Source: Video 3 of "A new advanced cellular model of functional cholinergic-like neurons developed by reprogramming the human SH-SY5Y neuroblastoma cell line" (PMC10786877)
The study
The authors grow SH-SY5Y cells mixed into a thin basement membrane matrix (3D culture) and treat them with retinoic acid for 7 days, then add NGF, neuregulin and vitamin D3 for up to 40 days (the "3D DMAP2 Mix" protocol). They test how far the cells come to resemble neurons in electrical activity, shape, synaptic markers, metabolism and intracellular transport.

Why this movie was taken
It is part of the description of vesicle trafficking in living cultures after 40 days of differentiation. Imaging is label-free digital phase contrast (greyscale, no fluorescent marker) on an Operetta CLS with a 63× objective, at 37 °C and 5% CO2, used to detect neurites and vesicles. It is a single panel, with one image every 2 s for 10 min (301 frames). There is no printed clock or scale bar in the frames seen. Red and yellow arrows, added by the authors, each point to a vesicle they followed.

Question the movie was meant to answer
Do vesicles move inside the neurites of these cells, and if so, in which direction and how does each marked vesicle behave over time?

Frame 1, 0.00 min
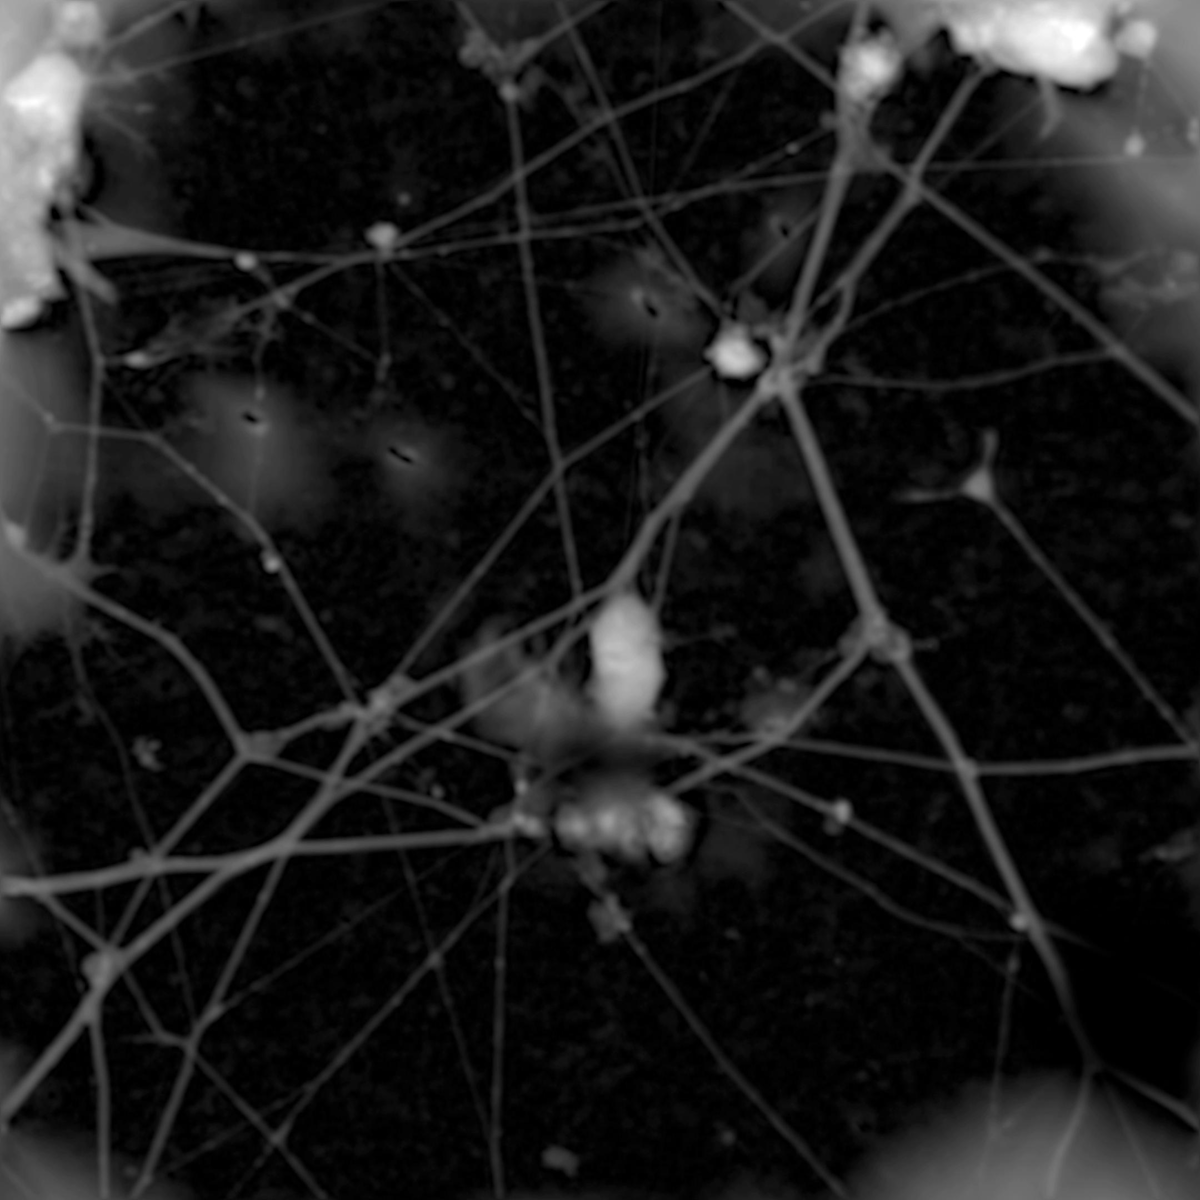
After 40 days of differentiation, these SH-SY5Y cells have built a neurite network. Rounded, optically thick cell bodies sit in clumps at the margins and near the centre, while long processes span the matrix between them. Thick tracts, probably several neurites bundled together, converge on shared nodes and split into finer branches. Their straight runs and angular junctions suggest that they are under tension. A small triangular expansion with short arms ends one isolated neurite to the right of the main node; it could be a growth cone or a branch point adhering to the matrix.

In neurons generally, such processes depend on transport along microtubules: kinesins carry cargo mostly outward and dynein returns endosomes, autophagosomes and trophic signals to the soma. Vesicles typically run, pause and sometimes reverse. The movie tests whether these cells sustain that traffic. Without a label, contrast comes from optical thickness and density, so a moving body could be an endosome, a lysosome or a mitochondrion.

For now the network looks largely continuous, with small dense swellings along several thin neurites. These may be cargo, fixed varicosities or attached debris; only movement will distinguish them. Direction relative to a soma will be hard to assign where tracts link several clumps or leave the field.

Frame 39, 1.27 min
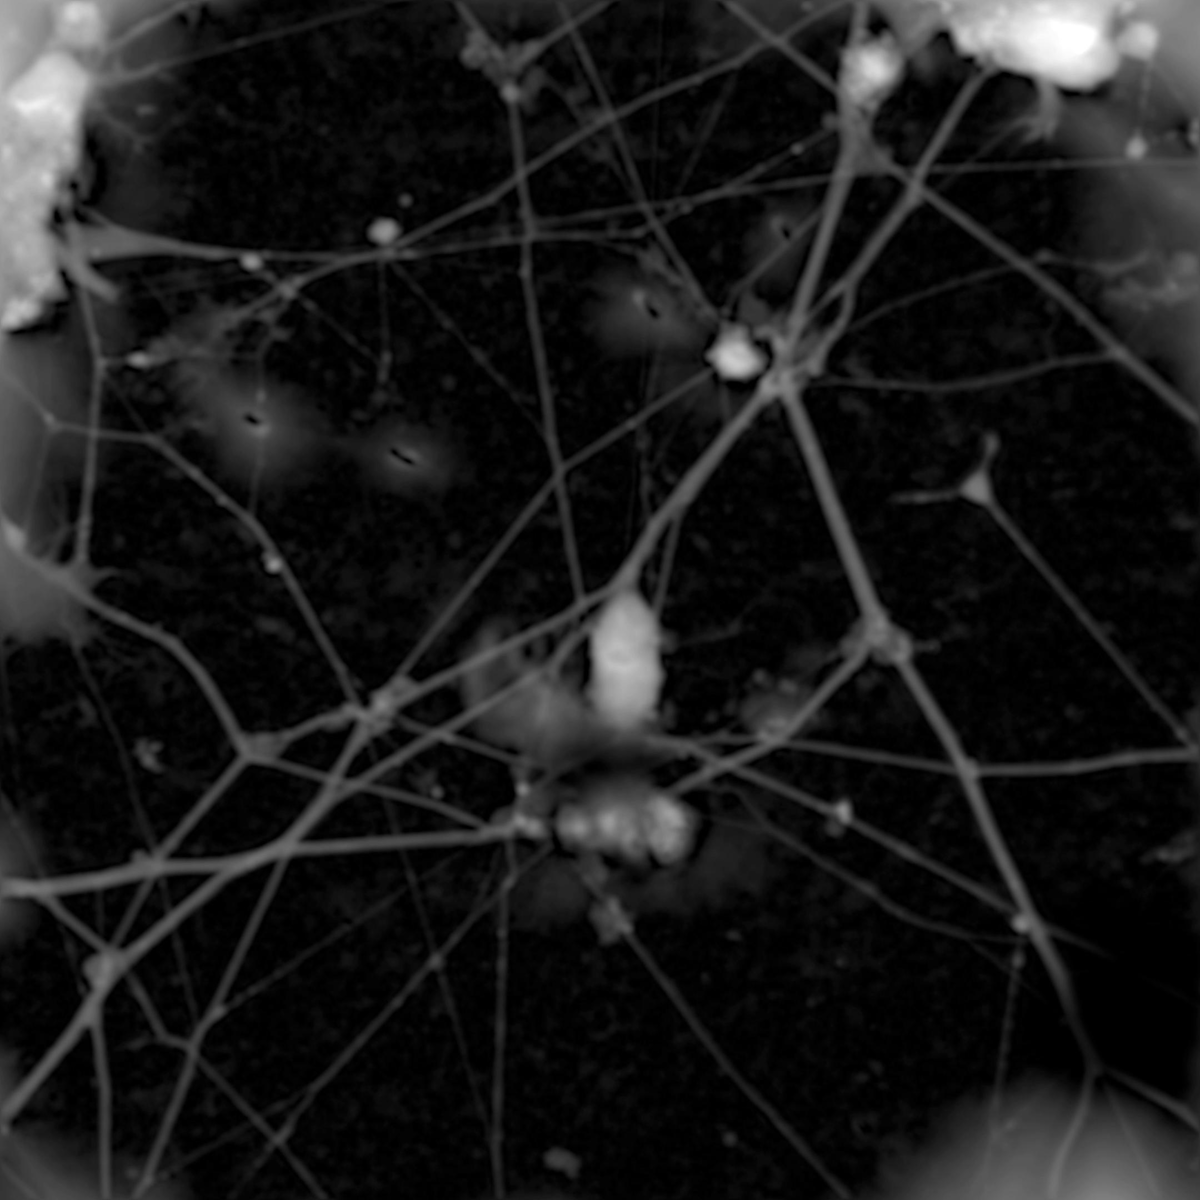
Cargo is already moving inside at least two thin neurites, while the tracts, nodes and cell clumps keep their arrangement. In the neurite with the triangular ending, a small dense body runs down the outer part of the shaft, away from the ending. It covers nearly the length of the oval central cell body in about 18 s, then halts at about 0.3 min just short of a crossing neurite and stays there. So fast and one-way a move along a still shaft implies active, motor-driven transport. If the central cell is 15–20 µm long, the pace is near the micrometre per second typical of fast transport in other neurons.

Below the central clump, a thin neurite carries two dense bodies. From about 1.0 min the one nearer the tract moves along toward its neighbour, so these are cargoes, not fixed varicosities. Other conspicuous swellings, beside the left clump and on the lower-right branches, stay at the same places and may be varicosities, attached material or paused cargo.

The triangular ending has not advanced. Its short arms persist with at most slight reshaping, which fits an anchored or paused growth cone but doesn't exclude a branch point. The shifting haze around the clumps is probably out-of-focus background.

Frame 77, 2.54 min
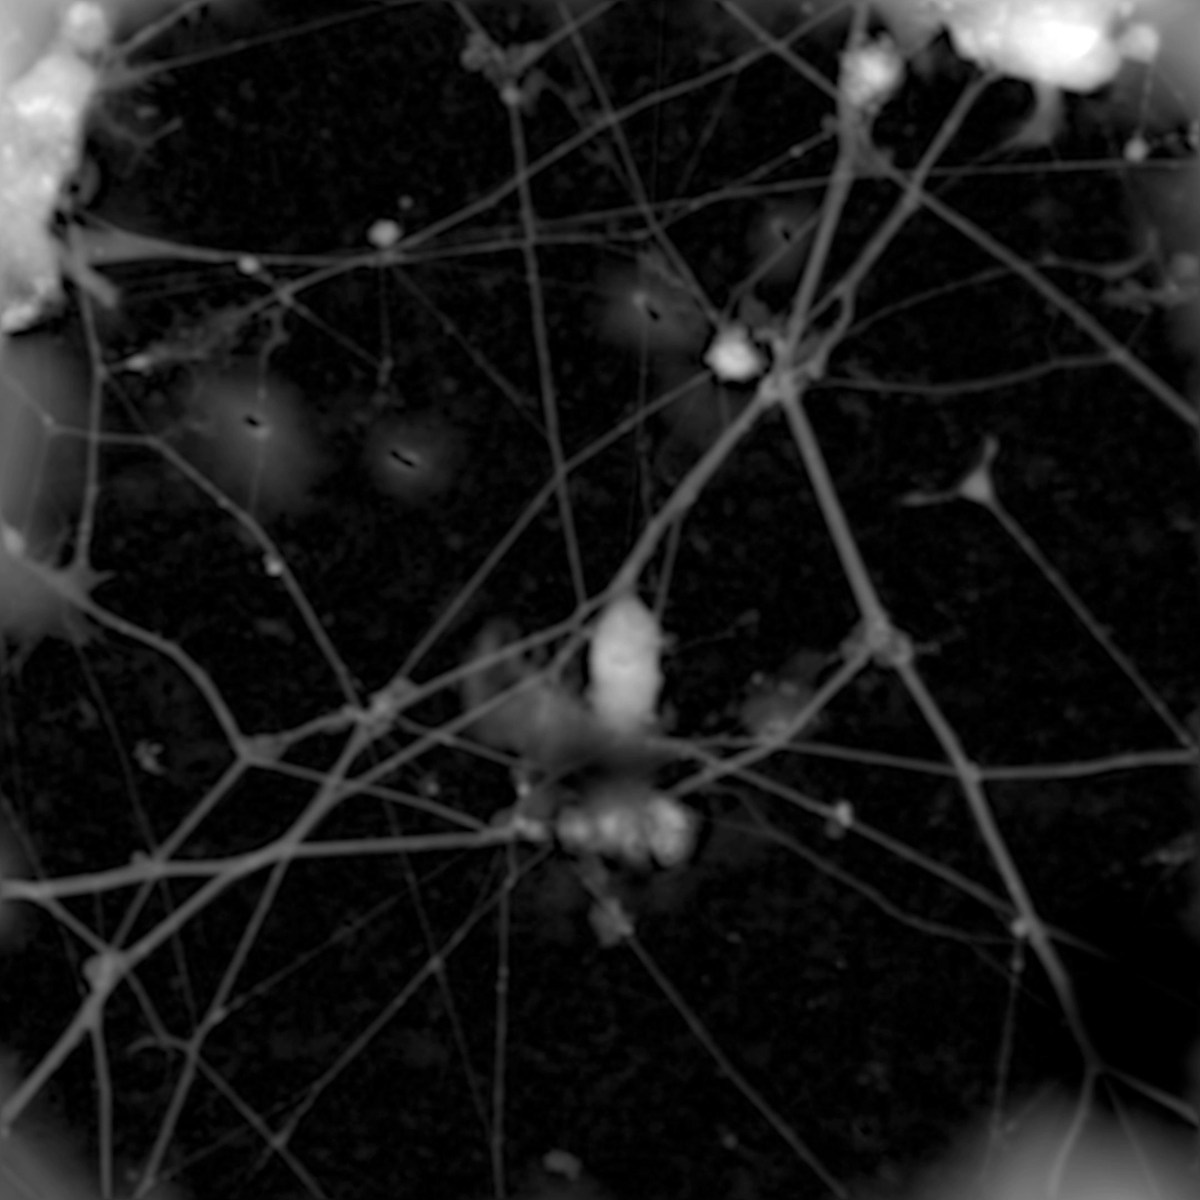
Two cargoes on the thin neurite below the central clump meet and part again, so transport here is not simply one-way. The trailing body catches up with the leading one by about 2.0 min; the two are indistinguishable for some seconds. They separate by about 2.4 min, with one displaced back toward the tract, and then close up again. Changing distance between two bodies on one still neurite rules out sliding of the whole shaft. In purified systems, vesicles carrying both dynein and kinesin show such runs, pauses and reversals (PMC10662051); that may apply here, but no motor is identified.

On the neurite with the triangular ending, the body that halted earlier creeps on toward the crossing neurite.

The free ends remodel too. The lateral arm of the ending shortens slightly and its end thickens, while the upright arm and body stay anchored. This strengthens the growth cone reading: probably actin-based protrusions are probing and pulling back without net advance. The spiky fringe below the upper-right clump becomes a smoother lobe. The conspicuous swellings beside the left clump and on the lower-right branch still hold their places.

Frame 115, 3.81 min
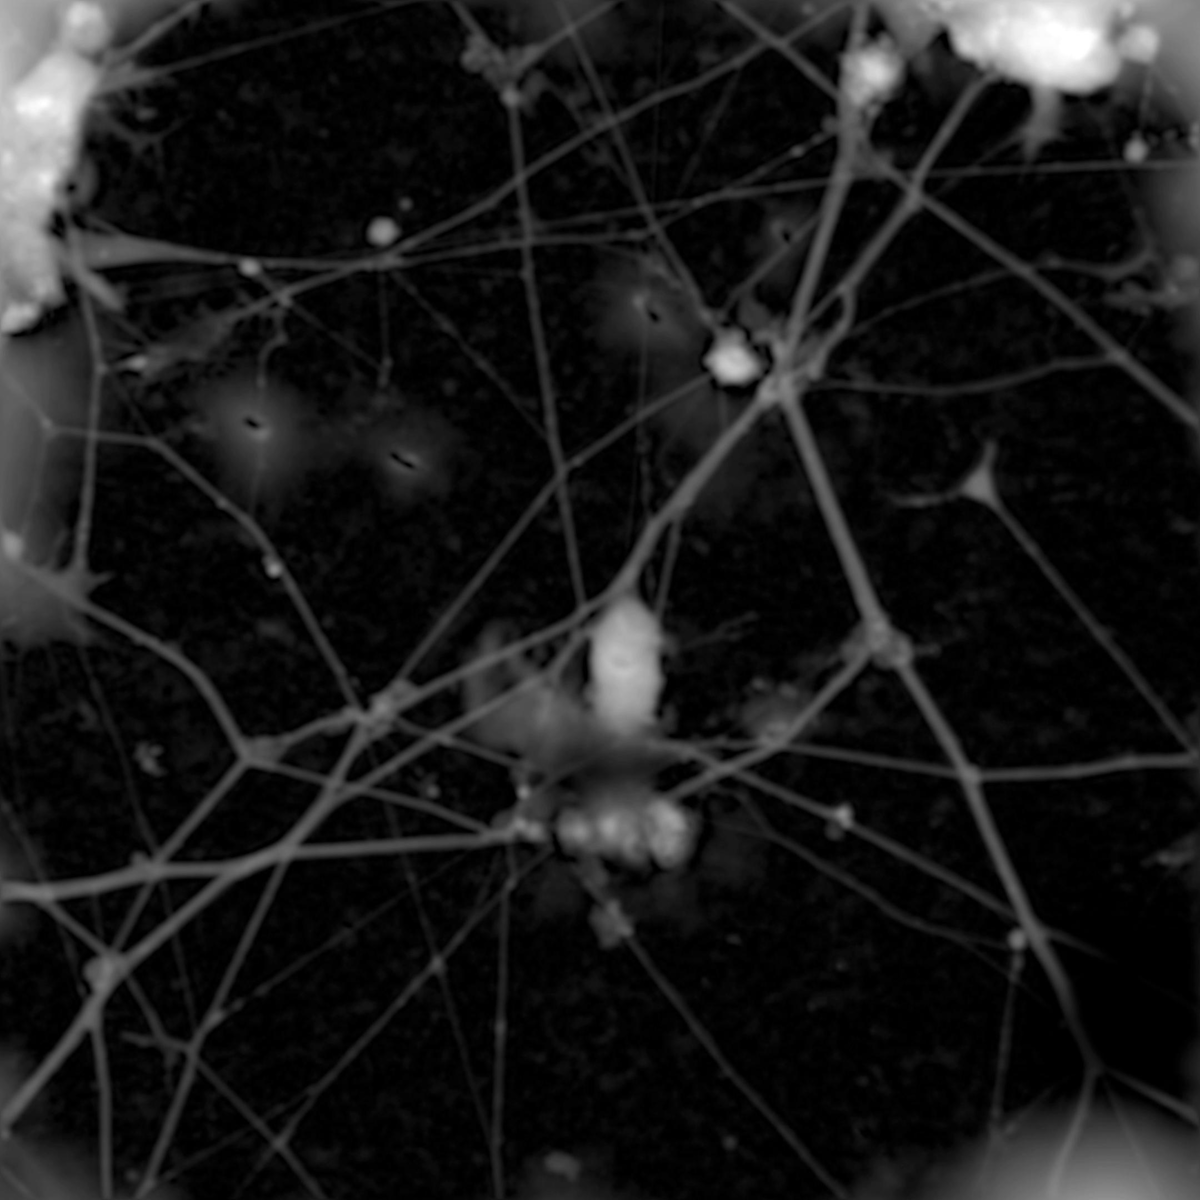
Transport is now visible on several neurites at once. A small body passes the fixed swelling on the neurite below the left clump at about 3.1 min and runs to that neurite's lower junction by about 3.75 min, more than one cell-body length in some 40 s. Below the central clump, a single dense body, probably the two earlier cargoes travelling together or overlapping, moves in halting steps away from the tract, by about a third of a cell-body length. The shafts themselves hold firm, so both movements fit motor-driven cargo running along microtubules.

Where a thin branch leaves the lower-right tract, a large round swelling slides slightly down the branch. A smaller swelling just beyond it stays put, so the gap between them narrows; this argues against flexing of the whole branch. It could be slow cargo or attached material sliding, and without a clear soma its direction cannot be called anterograde or retrograde.

The triangular ending gradually re-extends its lateral arm, which becomes longer and thinner, but its body does not advance. This supports an anchored growth cone, probably cycling between actin polymerisation and retrograde flow. The fringe below the upper-right clump becomes pointed again, so such edges probe more than they grow.

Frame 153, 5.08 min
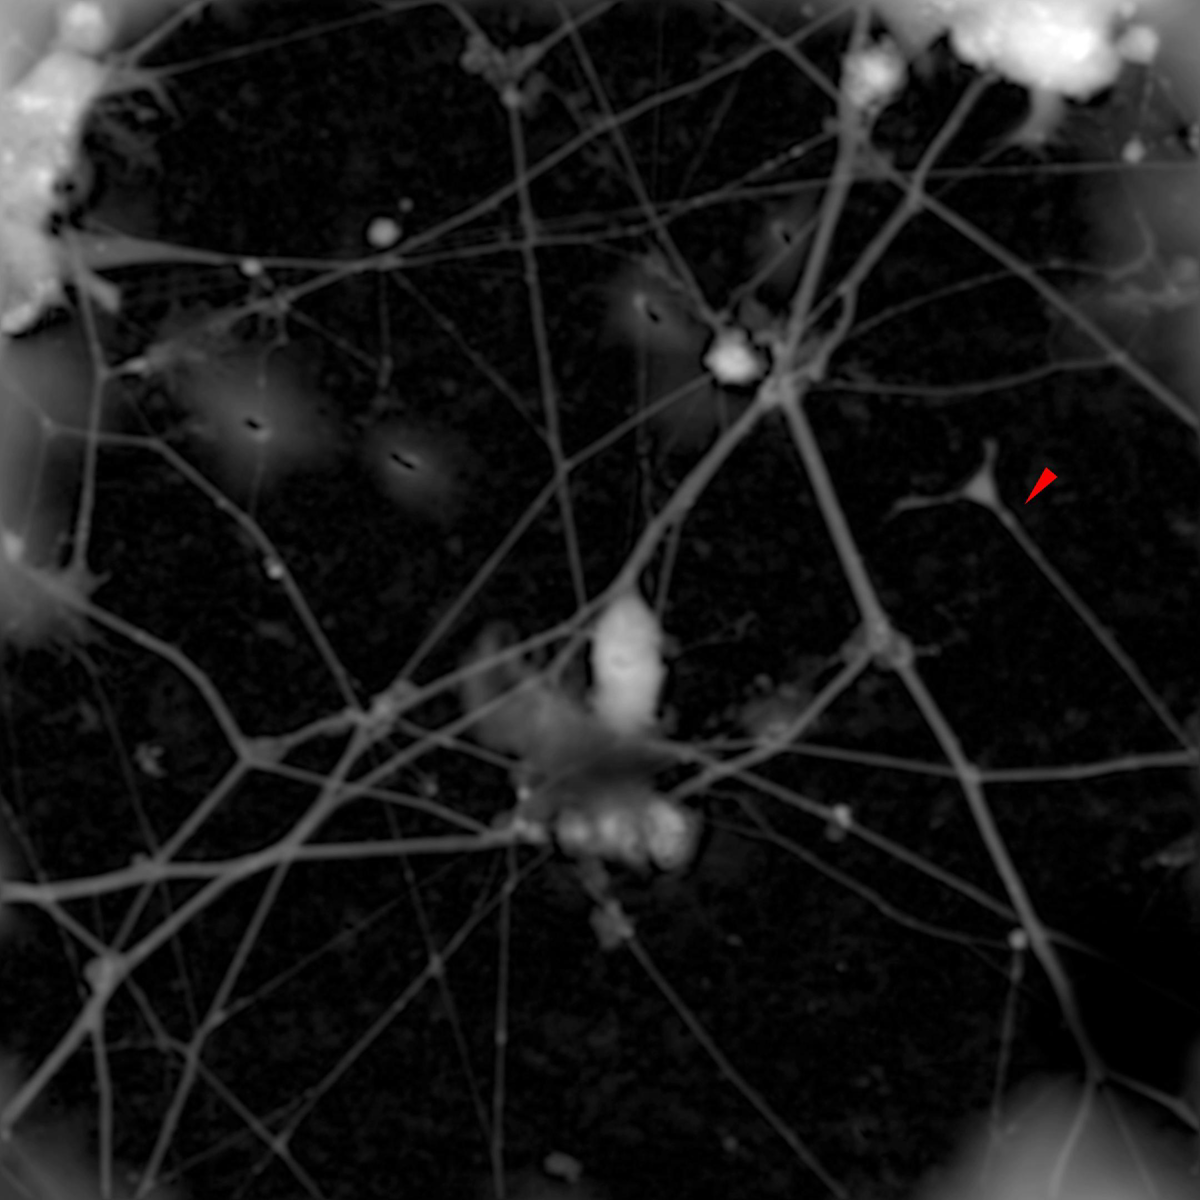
The neurite with the triangular ending releases cargo into its shaft, away from the ending. A thickening builds where the shaft leaves the expansion from about 4.4 min. The authors' arrow picks it up at about 4.9 min and follows it a short way down the shaft by 5.1 min.

The name for this direction depends on where the soma lies, which the field does not show. The authors call the path anterograde, which places the soma on the side of the ending. Yet the ending is far smaller than the cell bodies here and its free, mobile arms look like a growth cone; if it is one, the movement is retrograde. In axons, plus ends point away from the soma and dynein drives retrograde transport (PMC4893161), so the first reading would imply kinesin and the second dynein. Phase contrast identifies neither motor nor cargo.

The ending stays anchored: its lateral arm blunts, then bends at its end, with no net advance. Below the central clump, the travelling body drifts back toward the tract and then out again, so its net progress stalls. The large swelling on the lower-right branch now holds its place, so its earlier displacement was not the start of a continuous run.

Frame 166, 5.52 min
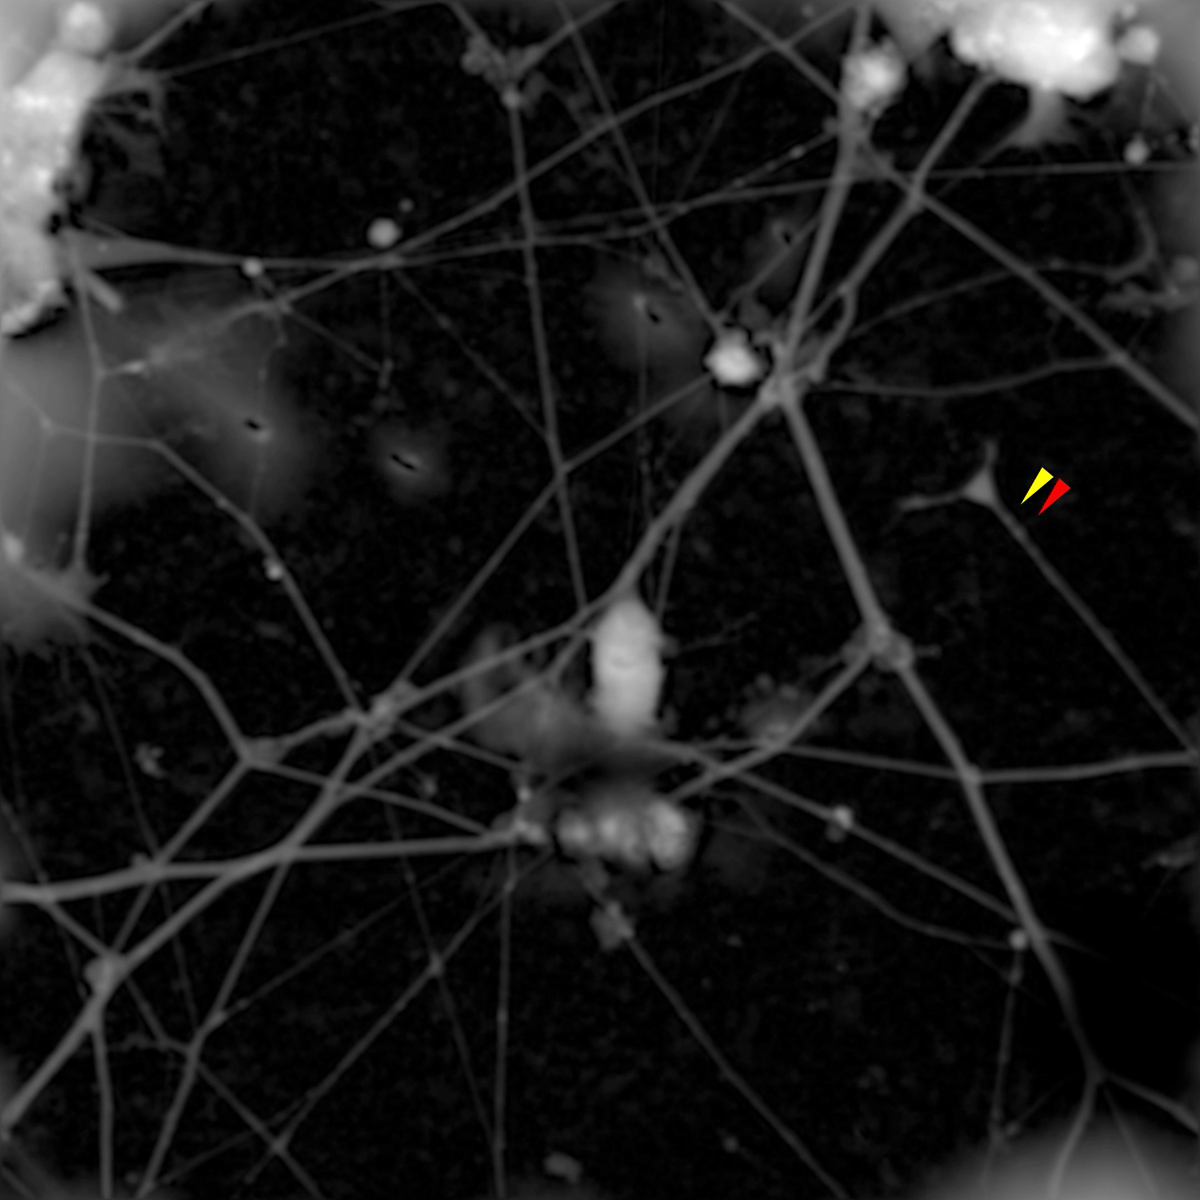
The cargo leaving the triangular ending proves to be two bodies that behave differently. They travel down the first stretch of shaft as one thickening and come apart at about 5.3 min, when the authors mark the rear one with the yellow arrow. The front one, marked by the red arrow, creeps on away from the ending. The rear one has stopped and shows no clear net movement, so the gap widens mainly because the first moves on. They may have been two touching vesicles or one that divided; contrast this low doesn't show which.

Divergence within one shaft means each cargo has its own hold on the track. The front one's motors still win, slowly, while the rear one is probably tethered or held between opposing motors.

The ending stays anchored as its lateral arm shortens and frays slightly at its end, so cargo is leaving without the neurite retracting. The spreading glow beside the left clump is probably out-of-focus background, since the neurites there hold their positions.

